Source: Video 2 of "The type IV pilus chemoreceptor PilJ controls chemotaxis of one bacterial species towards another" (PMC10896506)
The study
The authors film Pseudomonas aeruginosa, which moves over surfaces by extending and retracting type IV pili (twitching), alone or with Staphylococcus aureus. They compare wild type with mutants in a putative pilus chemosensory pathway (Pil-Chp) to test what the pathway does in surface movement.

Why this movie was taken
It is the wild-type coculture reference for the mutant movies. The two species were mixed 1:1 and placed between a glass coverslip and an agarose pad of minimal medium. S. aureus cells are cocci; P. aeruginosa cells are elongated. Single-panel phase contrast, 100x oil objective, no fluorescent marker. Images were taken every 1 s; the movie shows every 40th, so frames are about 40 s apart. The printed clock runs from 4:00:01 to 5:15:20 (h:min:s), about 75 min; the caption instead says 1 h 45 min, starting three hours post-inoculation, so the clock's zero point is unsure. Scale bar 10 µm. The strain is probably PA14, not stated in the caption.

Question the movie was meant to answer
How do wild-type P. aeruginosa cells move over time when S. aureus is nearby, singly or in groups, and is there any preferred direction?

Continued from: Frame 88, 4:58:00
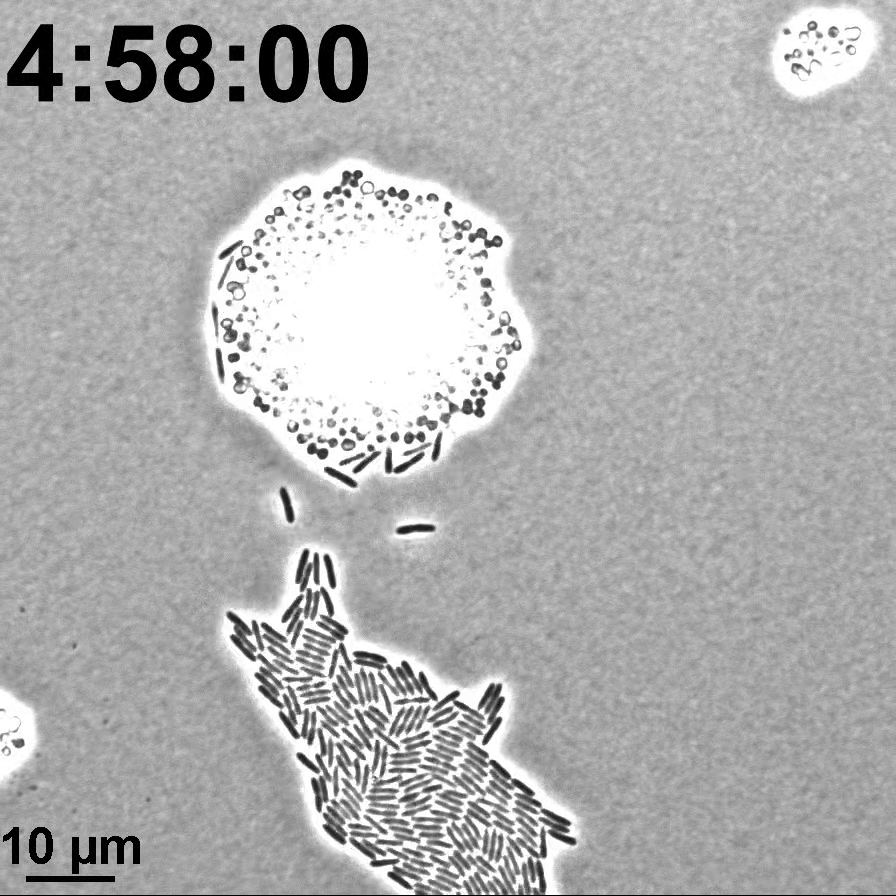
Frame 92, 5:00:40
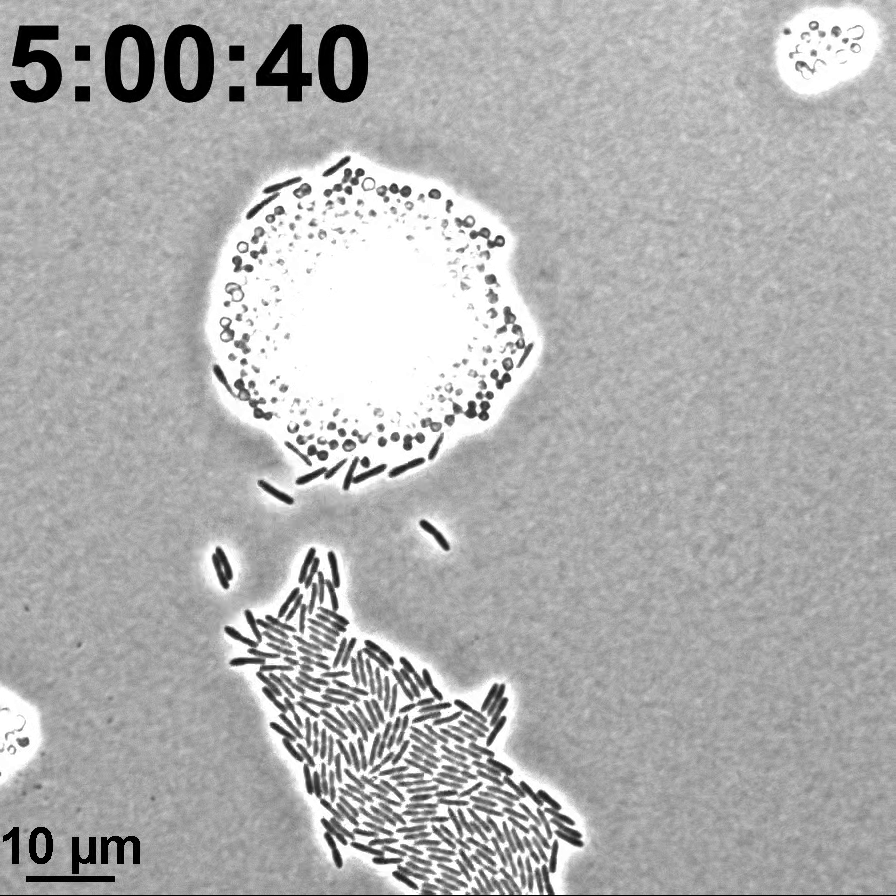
*P. aeruginosa* now travels around the *S. aureus* colony in both directions, so contact with the cocci does not stop twitching. Along the flank, the leading rods cover about 8 µm by 4:58:40, pause, then reach the colony's far pole by 5:00:40; another rod has appeared on the opposite flank. This stop-and-go travel suits continued pilus pulling, with the rods kept close by attraction, adhesion or trapped fluid. Near-side rods stand end-on to the rim at 4:59:20, then mostly lie flat again, and one ends just outside it. The cocci show no clear breach.

The raft opens a second exit. Rods at its outer corner string out by 5:00:01, and two are free, side by side, by 5:00:40. Their heading passes beside the colony, so release is not strictly aimed, while the main finger swivels without advancing.

The lone rod I called motionless pivots and shifts about 2 µm by 4:58:40, then rests, so it may only have been paused.

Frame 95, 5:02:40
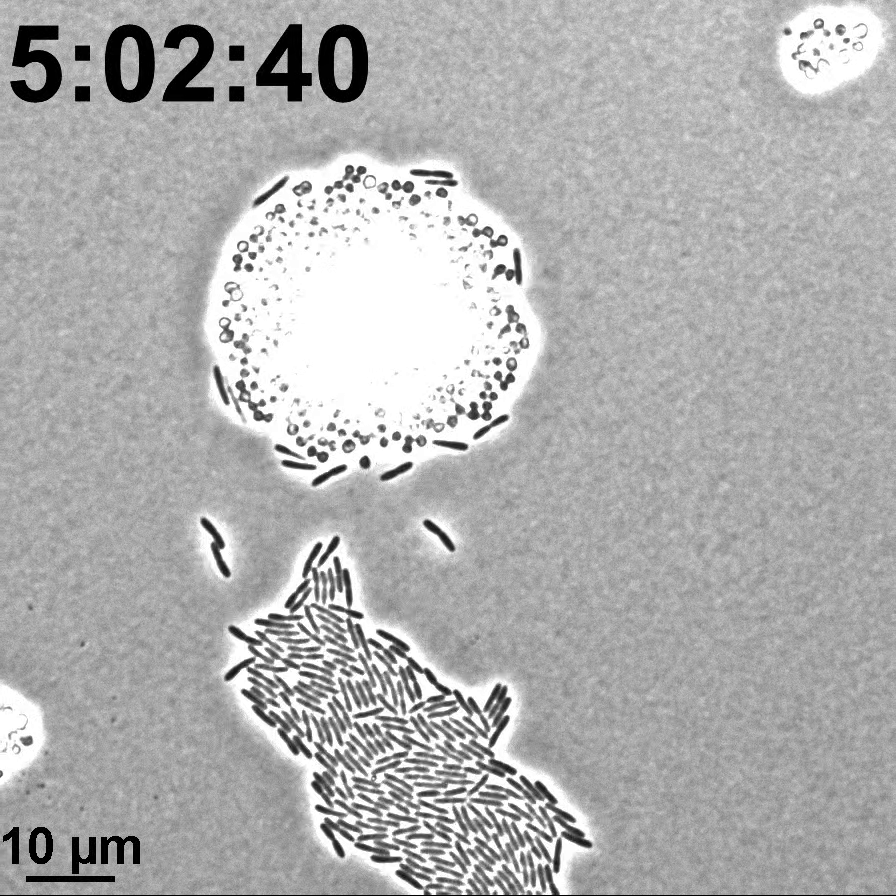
*P. aeruginosa* now redistributes around the *S. aureus* colony more than it recruits new rods: about a dozen stay at the rim. Two pass the far pole onto the opposite side, the leader covering about 11 µm. Another approaches them from the other way, creeping until 5:02:00, then travelling about 8 µm in 40 s. These bursts suit pilus retraction, with the curved path set by attraction, adhesion or trapped fluid.

Rods can also leave the rim briefly. At 5:01:20 one lies in the gap and another juts from the flank, yet both positions are empty by 5:02:00. The finger's tip rods look unchanged, so the gap rod probably backed off the rim and returned. Such a reversal could help rods stay near an attractant, though a new arrival is possible.

The escaped pair slides from side-by-side to end-to-end, its leader gaining about 3 µm, still heading beside the colony. The lone rod rests, the finger gains only about 1 µm, and the cocci show no clear breach.

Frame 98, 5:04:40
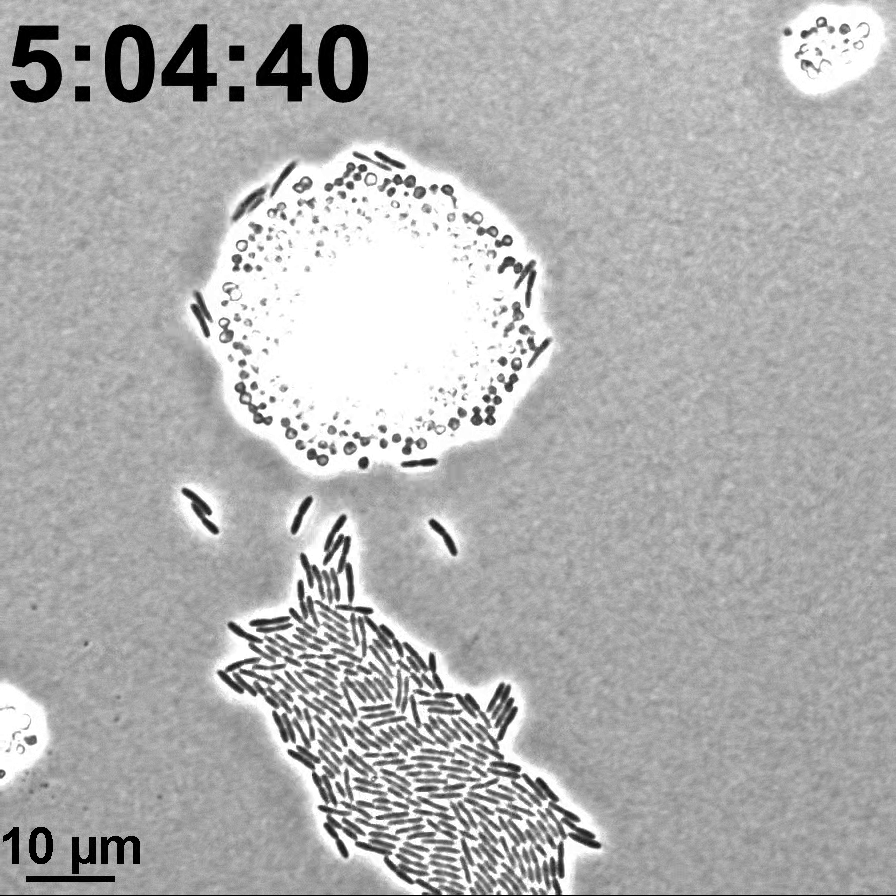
*P. aeruginosa* keeps patrolling the *S. aureus* rim, and contact does not hold a rod there permanently. The near rim falls from about six rods to one, while roughly ten now occupy the flanks and far side. Since the total stays near a dozen, rods have probably moved around the colony, although individual paths are hard to trace at this interval.

One rod stands end-on to the near rim at 5:03:20, then backs about 4 µm into the gap by 5:04:40. The finger's tip rods remain in place as it appears, which supports the earlier idea that rods can withdraw. It may have switched its active pilus pole or first pivoted; the frames cannot separate these.

The escaped pair closes side by side, then gains about 4 µm together, mostly by 5:04:00, still heading beside the colony. The finger gains roughly 2–3 µm, mainly after 5:04:00, led by two rods. The lone rod barely moves, and the cocci show no clear breach.

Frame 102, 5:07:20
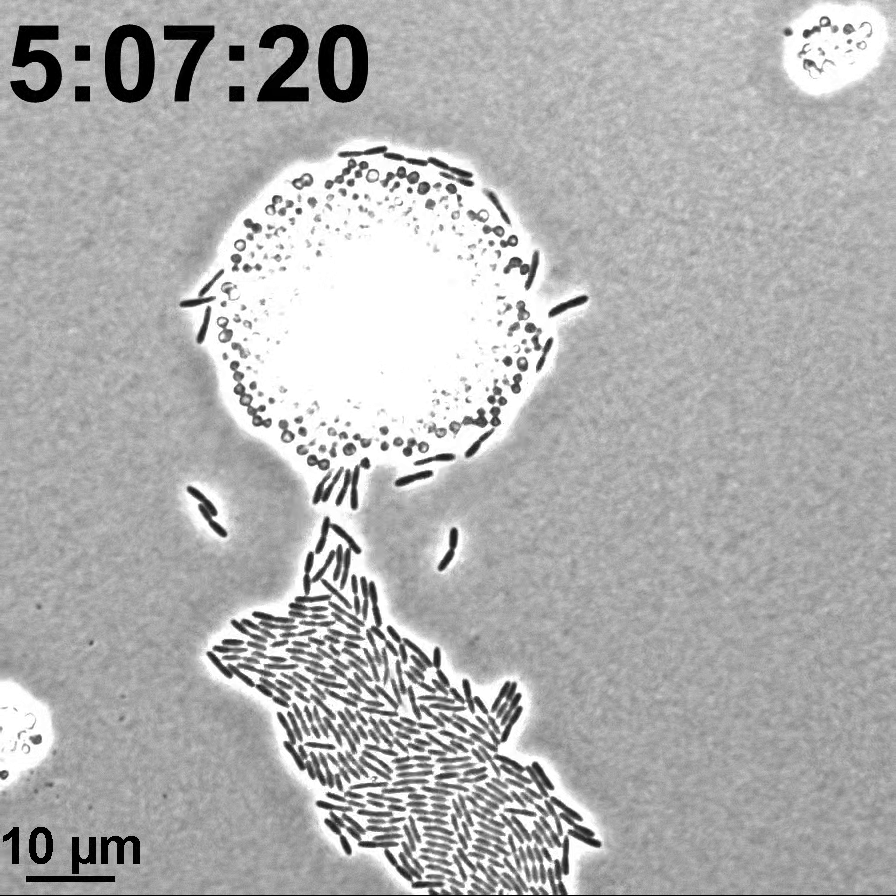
*P. aeruginosa* recruitment to *S. aureus* resumes, mainly along the existing route from the long finger. One tip rod is free by 5:05:20, when the rod that had withdrawn into the gap is still there. By 5:06:00 two rods occupy the gap and another lies at the near rim, probably the withdrawn rod returning. Three tip rods draw abreast by 5:06:40. By 5:07:20 four or five stand end-on to the cocci, probably including that trio, with fresh finger rods only about 1 µm behind. The rim population rises from about a dozen to nearly twenty.

Flank rods file past the far pole, while others turn end-on. One backs just clear of the opposite flank by 5:07:20, so withdrawal is not confined to the raft side.

The lone rod pivots sharply by 5:06:40 with little travel, perhaps by a one-ended pilus pull. The escaped pair and short finger stall, keeping recruitment biased toward the cocci, which show no clear breach.

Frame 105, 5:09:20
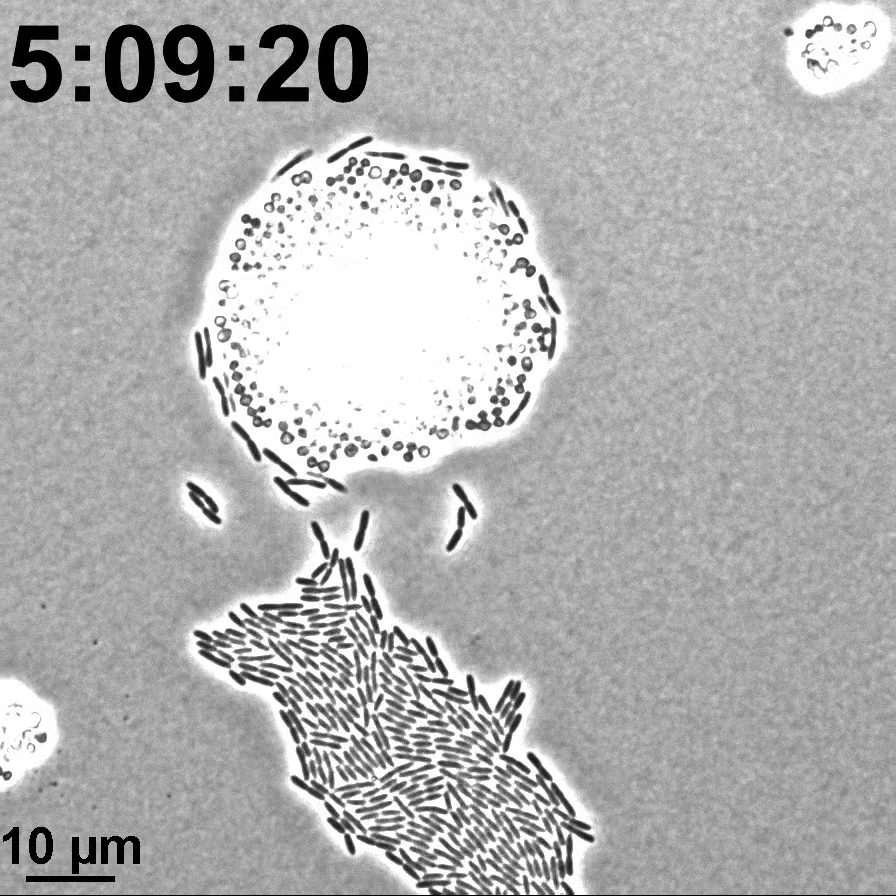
*P. aeruginosa* now reaches *S. aureus* along a brief bridge of rods. Finger rods pull forward until a loose chain joins raft to rim by 5:08:40; by 5:09:20 it has broken, with the finger's front left about 6 µm from the cocci and one rod loose beside it. Front rods probably outpull their cohesion with those behind, as in the earlier relay.

The rods that stood end-on turn flat and file along the flank nearest the escaped pair, which now carries about eight rods, while the near rim on the other side empties. The total edges past twenty. The rods jutting from both flanks lie flat again or are gone from those positions, so such withdrawals are brief.

One rod leaves that emptying rim and ends about 5 µm out, beside the lone rod, so contact is still reversible. The escaped pair only slides side by side, and the short finger stays stalled. The cocci show no clear breach.

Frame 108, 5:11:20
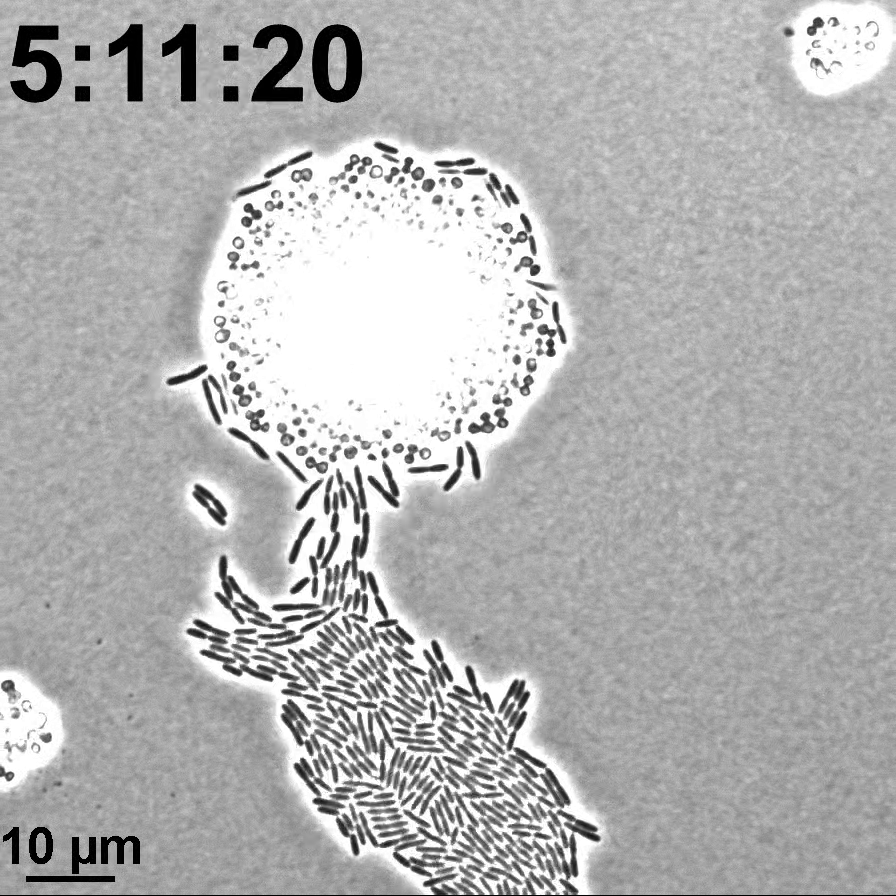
*P. aeruginosa* now connects raft to *S. aureus* with a broader, longer-lasting bridge. Rods lying crosswise behind the finger's tip swing into line by 5:10:00. Several ranks then stretch across by 5:10:40, and about a dozen loosely spaced rods still span the gap at 5:11:20. This rapid alignment and loosening suggests many rods are pulling with pili, with cohesion relaxing along the column, although pressure from behind may add to the push.

The withdrawn rod beside the lone one is probably back at the rim by 5:10:00, and the lone rod, now hinged like two daughters still attached, follows by 5:11:20, covering about 6 µm in 40 s. Its earlier stillness was therefore a pause, which weakens it as evidence against homing.

Outer-corner rods bend toward the colony by 5:10:00, but their tip then holds. Rods jut from the far side at 5:10:00 and from a flank at 5:11:20, so contact remains loose. The short finger stays stalled, and the cocci show no clear breach.

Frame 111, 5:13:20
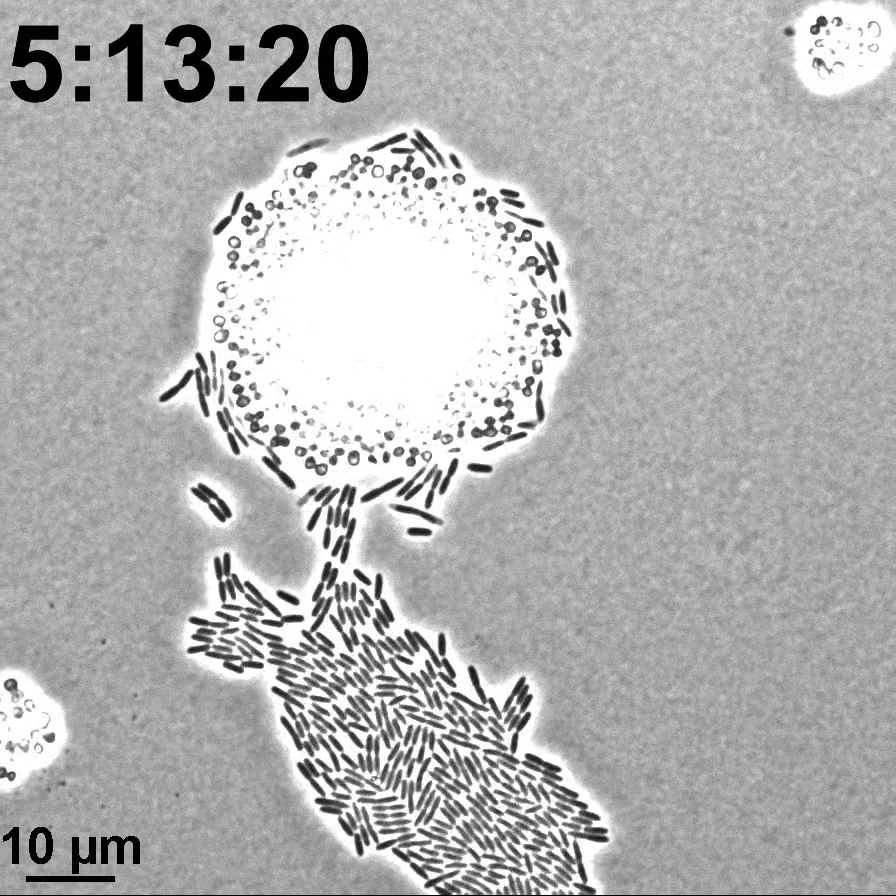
*P. aeruginosa* now delivers rods to *S. aureus* in repeated waves: the bridge empties onto the rim, then rebuilds from the raft. By 5:12:00 only two or so rods span the gap, while others lie flat along the near rim on both sides. The finger then regains about 3 µm by 5:12:40, and by 5:13:20 a column two to three rods wide joins raft to rim again. Front rods probably outpull their cohesion with those behind, as before, so the longer-lived bridge was still a passing surge.

A rod swings out of the notch beside the finger, stands free by 5:12:40 pointing at the colony, and has left that spot by 5:13:20, probably for the rim. Roughly thirty rods or more now line most of the circumference, yet two lie just clear of the near rim and one still juts from the flank, so contact remains loose.

The escaped pair, outer-corner tip and short finger stall, keeping recruitment on the established route. The cocci show no clear breach.

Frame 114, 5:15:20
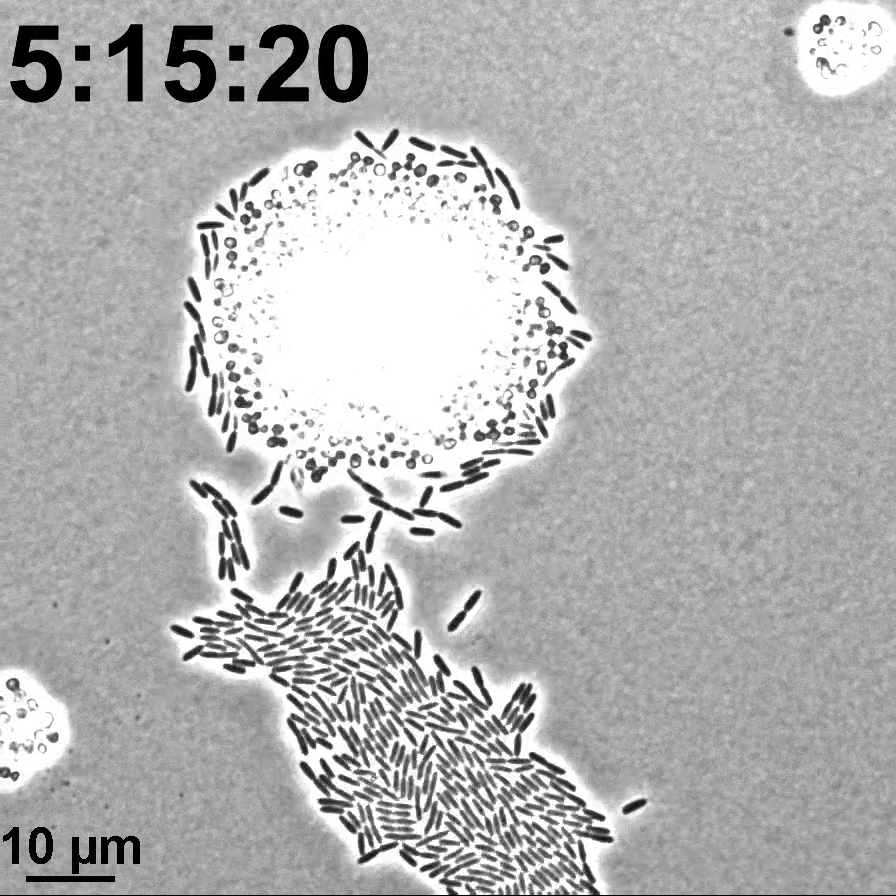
*P. aeruginosa* rods now leave the raft from several places, not only the long finger. The bridge thins by 5:14:00 and breaks by 5:14:40, its rods turning flat along the rim; by 5:15:20 the finger is blunt, with a single leader reaching rods just outside the cocci. About half a dozen outer-corner rods move up by 5:14:40 to join the escaped pair, which barely advances, and the whole file then separates from the raft. Following along a leader's path suits pilus pulling plus side-to-side adhesion.

A doublet, perhaps daughters still attached, frees itself beside the finger, but another rod leaves the far flank by 5:14:40 heading away from the cocci. Release therefore does not require aim at *S. aureus*, although most travel and accumulation still favour it.

Roughly forty rods ring the colony, and several lie loose in the gap. One blurred rod sits against the near-rim cocci and others flank a small protruding coccal group, possibly early wedging, but no clear breach is visible. The wild type thus shows collective spread, then single-cell twitching biased toward *S. aureus*.

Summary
*P. aeruginosa* shifts from a cohesive, growing raft to single-cell movement that gathers around *S. aureus*. Until about 4:20, both species mostly grow in place, and the raft's fingers creep at speeds growth pressure can explain. From about 4:24 to 4:47, the longer finger advances in bursts of 2–3 µm led by one or a few rods, and one rod on the far flank briefly detaches and returns (4:38). Intermittent type IV pilus pulling, restrained by cell-to-cell cohesion, probably drives this, though pili are not visible here.

By 4:48:40 three rods break free and the first is at the coccal rim, having crossed perhaps 11 µm in 40 s. Rods then collect at the rim, reach its far pole by 5:00:40 and keep turning, sliding and briefly backing off. From 5:07, the raft supplies rods in waves across bridges that form and break. By 5:15:20, forty or more rods ring the colony and a file leaves the raft's outer corner. The coccal colony nearly doubles in diameter, without a clear breach.

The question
The movie answers the question partly. It clearly shows wild-type cells moving first as a group (4:00:01 to 4:46:40), then also singly (4:48:40 onward), while the raft persists.

It supports a preferred direction toward *S. aureus*: the first escapee reaches the colony by 4:48:40, rods accumulate by 4:58:00 and 5:07:20, and they nearly encircle it by 5:15:20, while the short finger stalls. Exceptions are the far-flank rod that briefly detaches (4:38:00), the pair heading beside the colony (5:00:40) and the rod leaving the far flank (5:14:40).

In the paper's wild-type monoculture movie (S1), a raft also grows fingers and later sheds single rods, but from all around its edge. Leaving the raft is therefore not specific to coculture; the bias in where rods go is the better sign of a response. One coculture field still cannot separate attraction from the finger's initial aim plus retention at the rim, and it cannot identify the signal or Pil-Chp's role.

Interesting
1. Rods reach only the large colony, not the smaller coccal clusters. The one at the field edge lies only about 15 µm from the raft's outer corner at 5:15:20, yet no rods visibly reach it. Attraction may depend on colony size through secreted signal. Confidence is low, since that cluster is cut off by the field edge and the finger favoured the large colony. Colonies of varied size, or secretion-deficient *S. aureus*, placed at equal distances would test this.

2. Rods withdraw from the rim and appear to return, as around 5:04:40. Reversals may hold them near a signal without firm adhesion: in other work, twitching cells reverse more often when heading down an attractant gradient [PMC12632253], and cells meeting a coccal colony turn end-on and move back and forth [PMC6910820]. Confidence is moderate, because identities are uncertain at 40 s. Tracking the 1 s images with labelled pili, in wild type and *pilJ* or *chpA* mutants lacking flagella, would test this, with inert obstacles controlling for trapped fluid.

3. Rods leave in pulses and files, suggesting that cohesion gates escape and leaders guide followers. Confidence is moderate for pulses, low for following. Matrix mutants and single-cell tracking should show whether weaker cohesion brings earlier, less clustered release and whether followers reuse leaders' paths.

